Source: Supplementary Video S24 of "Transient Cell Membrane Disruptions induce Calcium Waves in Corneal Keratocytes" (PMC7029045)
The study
The authors use a multiphoton laser to make a small, transient plasma membrane disruption in one corneal stromal cell, film calcium in that cell and its neighbours, and test the effects of drugs and calcium-free medium. They use cultured human and mouse cells and pieces of human cornea.

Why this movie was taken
It belongs to a drug series on primary mouse corneal stromal cells in DMEM. From the order of the videos, the treatment here is most likely AMTB (10 µM, 30 min), a selective antagonist of the TRPM8 channel; its full legend was not available, so this is unsure. Green is the calcium dye Cal-520-AM, brighter when calcium rises. The red circle marks the laser target on the wounded (source) cell; the methods give a target diameter of 9 µm. Single panel, 20x objective, one scan per second, 50 scans. No clock or scale bar in the frames seen.

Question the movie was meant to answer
With the TRPM8 channel blocked, does calcium change in the targeted cell and in other cells after the laser pulse, and if so where and when?

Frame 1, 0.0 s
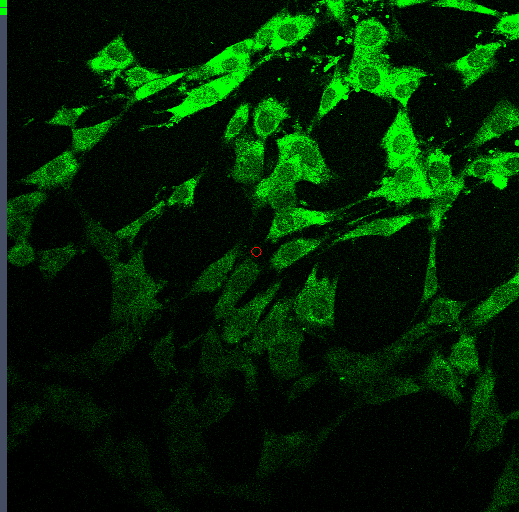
These are primary mouse corneal stromal cells, the fibroblast-like cells that maintain the cornea's collagen matrix, and here they appear to be at rest before wounding. They lie as spindle-shaped and polygonal cells whose processes meet or overlap, leaving cell-free gaps. Resting cells hold cytosolic calcium near 100 nM, about ten-thousandfold below the medium, using plasma membrane and ER pumps. A membrane tear should let calcium flood in, which in other cells triggers resealing. Neighbours could then respond to ATP released from the wounded cell, to messengers passing through gap junctions, or to entry through their own channels. TRPM8 is a calcium-permeable cation channel best known for sensing cold; human corneal keratocytes express it, and AMTB blocks their responses to its agonists menthol and icilin (PMC6262029). If the drug here is AMTB, as is likely, the experiment asks whether either response needs it.

The target sits on a faint strip, barely brighter than the cell-free gaps, between the end of an elongated cell and a pointed corner of a spread cell, so either or both could own the wounded process. Cal-520 is brighter around many nuclei than inside them, probably reflecting dye in thicker cytoplasm or organelles. The steep fall in brightness across the culture probably reflects uneven loading or focus, since a single-wavelength dye cannot compare calcium between cells. Each cell must therefore be judged against its own baseline, and the brightest, near-saturated cells could hide a further rise.

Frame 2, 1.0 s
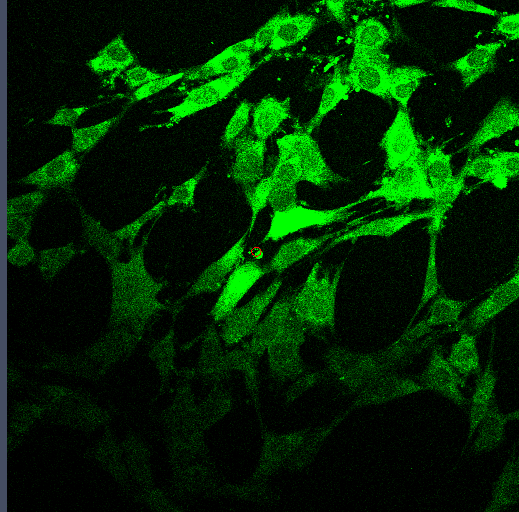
The laser has injured the target site, and cytosolic calcium has already risen in a pattern graded around the wound. Cal-520 rises about fourfold in the elongated cell whose end reaches the target, probably the source cell, and saturates much of it as well as a spread cell on the target's opposite side. Their nuclei are no longer distinguishable, so calcium probably rose throughout both cells within one scan, although saturation hides its peak and direction of travel. The wound-facing ends of two more cells, linked by a thin process that lights up beside the target, have also risen, while the rest of each lags. Small bright remnants at the target fit local damage.

Farther out, many cells rise weakly: by about 45% at 45–70 µm, 30% at 70–125 µm and 10% at 160–200 µm, with almost nothing beyond. Cells at the edges of the field and bright debris do not change, and companion movies with BAPTA or calcium-free medium lack this early rise, so it is probably calcium rather than a focus shift. Reaching 200 µm within one scan is too fast for ATP diffusion or for the 9–23 µm/s waves of astrocytes (PMC5640625), unless the pulse lengthened the interval. A mechanical jolt is one guess; laser-made bubbles can raise calcium in HEK cells without tearing them (PMC8058710). If AMTB is present and effective, neither the surge nor this weak rise requires TRPM8.

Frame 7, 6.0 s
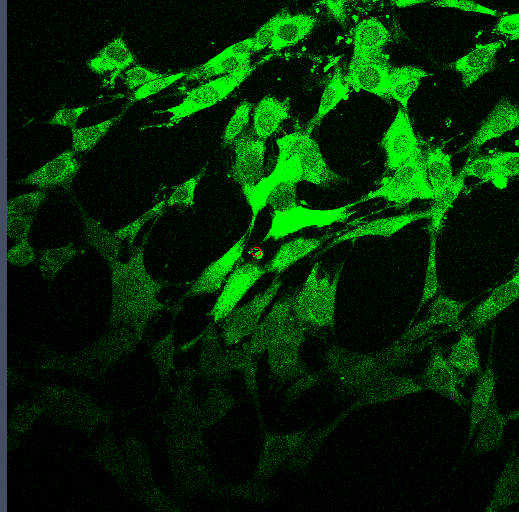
A third cell has now been crossed by a visibly travelling calcium front. Cal-520 was already high at 1 s in the end of this cell facing the wound; the bright front then spreads through the cytoplasm and over the nucleus by 5–6 s. Taking the target as 9 µm, it covers about 33 µm in 4 s, roughly 8 µm/s. That steady advance fits a regenerative wave, probably ER release through IP3 receptors, better than calcium diffusing from a tear, although saturation hides whether its height is maintained. The start at the end carrying a thin process past the wound suggests that the signal entered there, by ATP, gap junctions or damage to the process itself.

The cell flanking the source cell fills more slowly, its front reaching about halfway along, while the other flanking cell, on the spread cell's side, rises first at its own wound-facing end. A cell overlapping or touching both the third responder and the spread cell keeps only the modest rise, about 1.5-fold, that it showed at 1 s, so contact alone does not pass on the strong signal. The spread cell remains saturated and brightens further along its far process, while the elongated, probable source cell loses saturation toward the wound, perhaps through calcium removal or dye leakage. The weak wider rise persists almost unchanged. If AMTB is working, TRPM8 is not essential for this spread.

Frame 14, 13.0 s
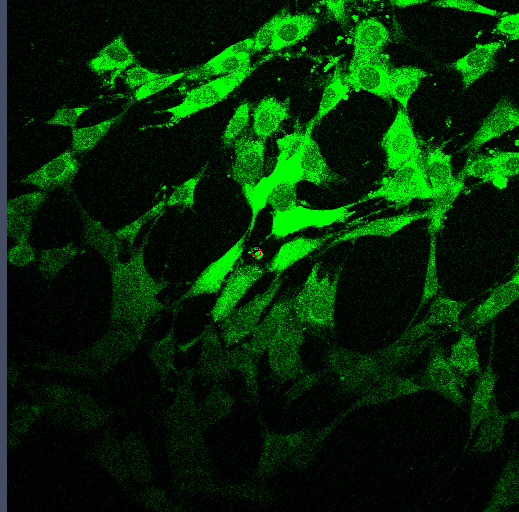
The calcium response is now splitting into recovery or leakage in the probable source cell and a slow filling of the two cells flanking the wound. The elongated source cell keeps losing Cal-520 signal, most at its wound-facing end. Pumps could be clearing calcium after resealing, but dye escaping through an open tear would look the same, so this does not show repair.

The flanking cells approach saturation by 13 s, and calcium travels through both of them from the wound-facing end toward the far end at roughly 3–4 µm/s, about half the speed seen in the third responder. A slow front of this kind could be a weakly regenerative wave or a messenger such as IP3 diffusing in from the wound side; in HEK cells a 2.3 µm/s front was attributed to ER-supported reaction and diffusion (PMC8058710).

The third responder and most of the spread cell stay saturated, and signal now extends along a thin process leading from the third responder away from the wound. The spread cell's wound-facing corner has drawn back or lost dye over about 4 µm, a hint that this cell too was damaged. The cell between these two rises a little further, to about 1.8 times rest, far less than they do. The weak rise in farther cells holds until about 10–12 s and then begins to ebb. If AMTB is working, this slower recruitment does not require TRPM8 either.

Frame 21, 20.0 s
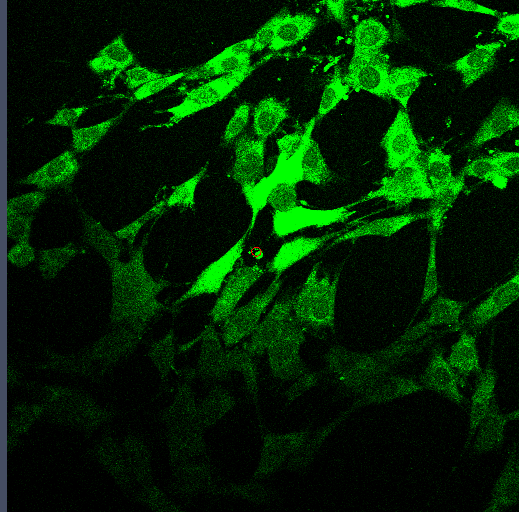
Calcium has now reached another cell farther from the wound, while the early neighbours hold it high and the probable source cell keeps losing signal. A small cell across a cell-free gap, about 85 µm from the target, begins a second, distinct rise near 14 s and peaks at about 20 s, roughly 45% above its level before this rise, with its nuclear outline filled in. Its delay and separation favour ATP spreading through the medium, though a thin unseen contact could carry the signal.

Both flanking cells are now nearly saturated and still filling toward their far ends. The third responder stays saturated and its outward process still brightens. The spread cell's body is saturated too, but its thin far end, dim enough to be read, has been falling since about 10 s. Calcium in the neighbours is therefore not one common plateau; continued entry, perhaps store-operated, or lingering ATP could sustain those still high.

The cell between the two bright responders peaks near 17 s at about twice its resting signal and starts to fall, so it is a weak responder rather than a silent one. The weak wider rise has mostly faded.

The source cell dims along its whole body, and the last few micrometres of its wound-facing end fall below their pre-wound level, which points to dye loss or withdrawal of that end rather than pumping alone. If AMTB is working, recruitment at a distance does not need TRPM8.

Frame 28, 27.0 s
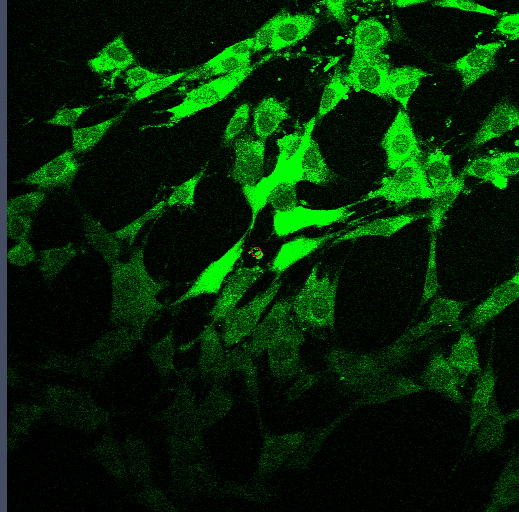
The response is moving outward in time: the strong neighbours stay high, the brief responders recover, and a new cell begins to rise. The new responder lies just beyond the source cell's far end, away from the wound. From about 20–22 s its Cal-520 signal climbs from the end nearest the source cell, reaching about 1.7 times its earlier level by 27 s. The signal may pass along the source cell and through a contact, or ATP may arrive late; the movie cannot tell.

The small cell across the gap falls steadily from its 20 s peak, and the cell between the two bright responders returns most of the way to rest. The bodies of the spread cell, the third responder and both flanking cells remain saturated. One flanking cell's far end and the third responder's outward process are still brightening, while the spread cell's thin far end and wound-facing end decline, so entry and pumping balance differently in each cell. Persistent near and brief distant rises resemble astrocyte waves, where gap junctions carry the first and ATP the second (PMC5640625); whether that holds here is a guess.

The source cell dims only slightly more and becomes patchy. The slowing fits either a resealed cell nearing its resting calcium or leakage running down. If the drug is AMTB and effective, neither the sustained rises nor this late recruitment requires TRPM8.

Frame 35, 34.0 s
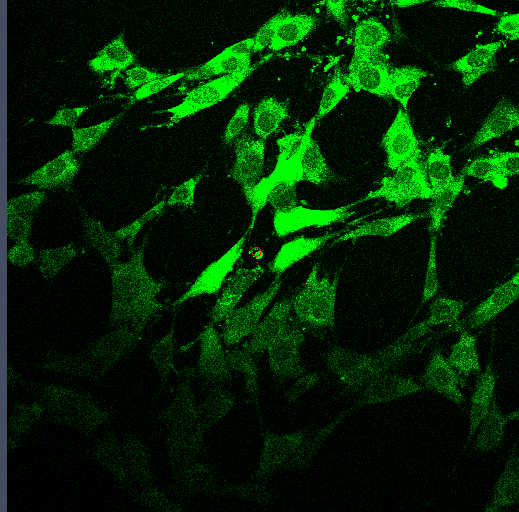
Strong neighbours begin to lower their calcium while the late responder is still filling. Between about 31 and 34 s Cal-520 begins to drop below saturation at the wound-facing ends of both flanking cells and in parts of the third responder, whose outward process also starts to fade; most of each cell body remains saturated. Distant cells hold steady and the late responder brightens, so a general focus shift or bleaching is an unlikely cause. Extrusion by plasma membrane and ER pumps is probably starting to outpace entry. Thin regions hold less dye and so leave saturation first, so this need not mean that calcium falls there first.

The spread cell, among the first to light up, continues the slow decline already visible in its unsaturated far process, while its main body stays saturated. The small cell across the gap is close to its level before its own transient.

The late responder beyond the source cell climbs to more than twice its earlier signal, and the brightening advances from its source-facing end into the body over several seconds, much more slowly than the front in the third responder. The outward signal is therefore not yet spent.

The probable source cell is dim and mottled, perhaps because organelle-held dye stands out as the cytosolic signal falls; resealing is still unproven.

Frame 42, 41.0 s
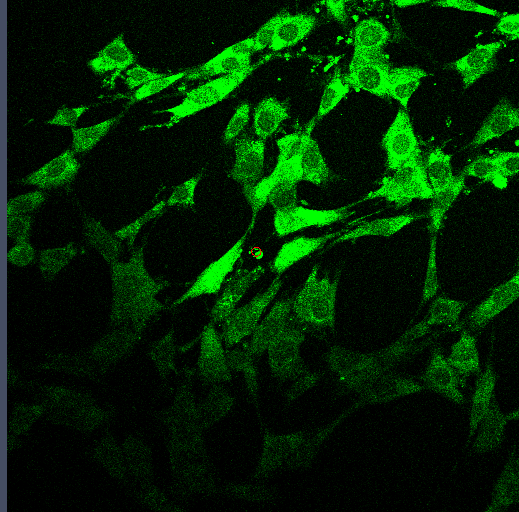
Calcium recovery is now under way in the early-responding neighbours, while the late responder keeps rising. The spread cell's wound-facing end clearly leaves Cal-520 saturation, although its main body stays near it. The third responder dims over most of its body, and the process it sends away from the wound fades clearly. The two flanking cells, which filled later, keep mostly saturated bodies with some loss at their wound-facing ends. Recovery thus broadly follows the order in which cells were filled, although saturation hides its true onset.

PMCA and SERCA pumps are probably outpacing entry as ATP is broken down or receptors desensitise. The cell between the two early responders is back close to rest and barely changes, so bleaching or defocus is a poor explanation. If the spread cell was itself torn, as its withdrawn wound-facing corner may suggest, dye loss could contribute.

The late responder beyond the source cell reaches about 2.6 times its earlier signal, with its far half now brightening too. Its rise over some 20 s has no sharp front, which fits gradual messenger arrival or slow entry better than a fast ER wave. The probable source cell stays dim, with small bright spots that may be organelle-held dye; resealing remains unproven. If AMTB is working, neither late recruitment nor the onset of recovery needs TRPM8.

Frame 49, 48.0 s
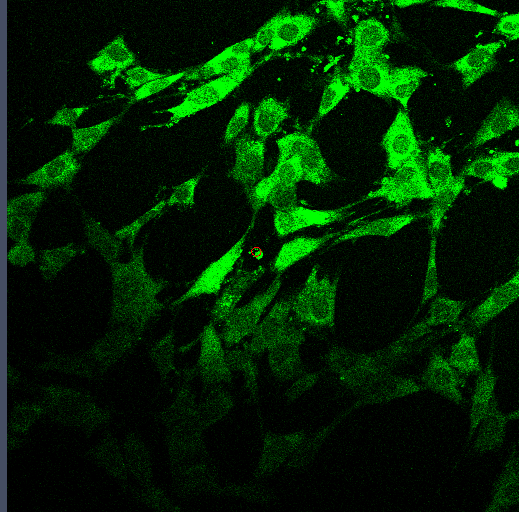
The third responder leads the recovery, with calcium in its cell body now falling out of the saturated range. Its nucleus emerges as a darker oval around 44 s and is clear by 46–48 s, while its process away from the wound returns close to its pre-wound brightness. The nucleus reappears because the whole cell's Cal-520 signal is falling; this alone does not show that nuclear calcium drops first. The spread cell also loses signal at its wound-facing end, where a nuclear outline appears, but much of the rest stays saturated. It lit up before the third responder and began to decline earlier, yet its body recovers more slowly, so stimulus strength or pump capacity probably matters as well as recruitment order.

The flanking cells separate: the one on the spread cell's side loses saturation over more than half of its body, while the one beside the source cell keeps a mostly saturated core. The late responder beyond the source cell levels off near three times its earlier signal, so the last cell recruited is holding while the first ones recover. The cell between the early responders and the probable source cell barely change, and no cell fires again.

With AMTB likely but unconfirmed, calcium rise, local spread, late recruitment and partial recovery all occur; full recovery and resealing remain unseen.

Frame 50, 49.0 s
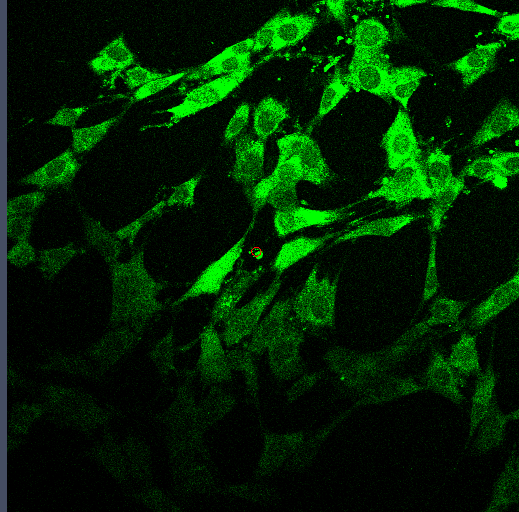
The system barely changes in this last second. The neighbours are still slowly clearing calcium when the recording ends. The spread cell's nucleus remains visible at its wound-facing end, while much of the rest of its body stays saturated with Cal-520 signal. The third responder keeps its visible nucleus, and both flanking cells remain well above rest. Calcium removal by pumps is therefore probably gradual and unfinished, taking tens of seconds. The late responder beyond the source cell still holds its raised signal.

The probable source cell remains dim and mottled. Its wound-facing tip is below its pre-wound signal while its far end is still about twice its own, which suggests dye loss or withdrawal at the wound; resealing cannot be judged.

Over the movie, calcium rises within the first scan beside the target and weakly over about 200 µm, fills a few nearby cells at 3–8 µm/s by about 13 s, recruits a small cell at 14–20 s and another from about 20 s, and then partly recovers. If the drug is AMTB and effective, TRPM8 is not essential for any of these steps. Whether blocking it weakens or shortens the response needs repeated untreated controls and unsaturated measurements.

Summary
Corneal stromal cells keep resting cytosolic calcium low by pumping; a membrane tear lets calcium in, and signals from the wounded cell can raise it in neighbours. By 1 s after imaging begins, calcium has surged in the probable source cell and a spread cell across the target, and has risen weakly in many cells, fading with distance out to about 200 µm. A third cell, already bright at its wound-facing end at 1 s, is crossed by a front of about 8 µm/s by 5–6 s, probably through ER release. Two flanking cells fill from the wound side at 3–4 µm/s and near saturation by 13 s. The weak wider rise has mostly faded by 20 s, when a small cell about 85 µm away reaches the peak of its own brief rise. From about 20–22 s a cell beyond the source cell's far end rises slowly, to roughly three times its earlier signal by 44 s, and stays there. The source cell loses signal throughout; its wound-facing tip falls below its pre-wound level, which points to dye loss or withdrawal there. The spread cell's far end declines from about 10 s and the other strong responders from about 31–34 s; all are still above rest at 49 s.

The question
The movie answers this partly. Yes, calcium changes in the probable source cell and in others: strongly in two cells by 1 s, a third at 1–6 s, two flankers by 13 s, briefly in a small cell at 14–35 s, and late in another from about 20 s, on top of a weak, wide rise in the first second. The strong, lasting responses lie near the wound or the source cell, while a cell between two of them gives only a weak, brief one. Whether TRPM8 is blocked is unconfirmed; if it is, the channel is not essential for these rises. The untreated mouse movie (S21) shows the same sequence: two cells saturate by 1 s, neighbours follow, and separate cells up to about 130 µm away respond at 10–20 s. Its cells near the wound recover further by 49 s and its first-second rise is narrower, but one movie each, at different brightness, cannot show a drug effect. Saturation hides peaks, and the source cell's identity is inferred.

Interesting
1. The late responder lies near the source cell's far end and brightens from the end nearest that cell. The signal may travel through the source cell and pass on by gap junctions, or ATP may accumulate. The rise is fairly certain, the route a guess. Test with carbenoxolone versus apyrase.

2. Many cells rise weakly within the first scan, by about 45% at 45–70 µm and 10% at 160–200 µm, then recover over about 20 s. Edge cells and debris do not change, and the BAPTA and calcium-free movies lack the early rise, so it is probably calcium entry. It seems too fast for diffusing ATP; a pressure or fluid jolt from the laser pulse is one guess. Test by firing the same pulse into a cell-free gap, with and without P2 receptor antagonists or a mechanosensitive channel blocker, and by recording the true interval between scans.

3. One cell touches or overlaps two strong responders yet only doubles its signal, peaking near 17 s and recovering while both stay high. It may have few receptors or little junctional coupling, or a poorly filled ER store. The weak response is fairly certain, its cause unknown. Test by adding ATP afterwards, then ionomycin to check the dye, and staining for connexin 43 and P2Y receptors.

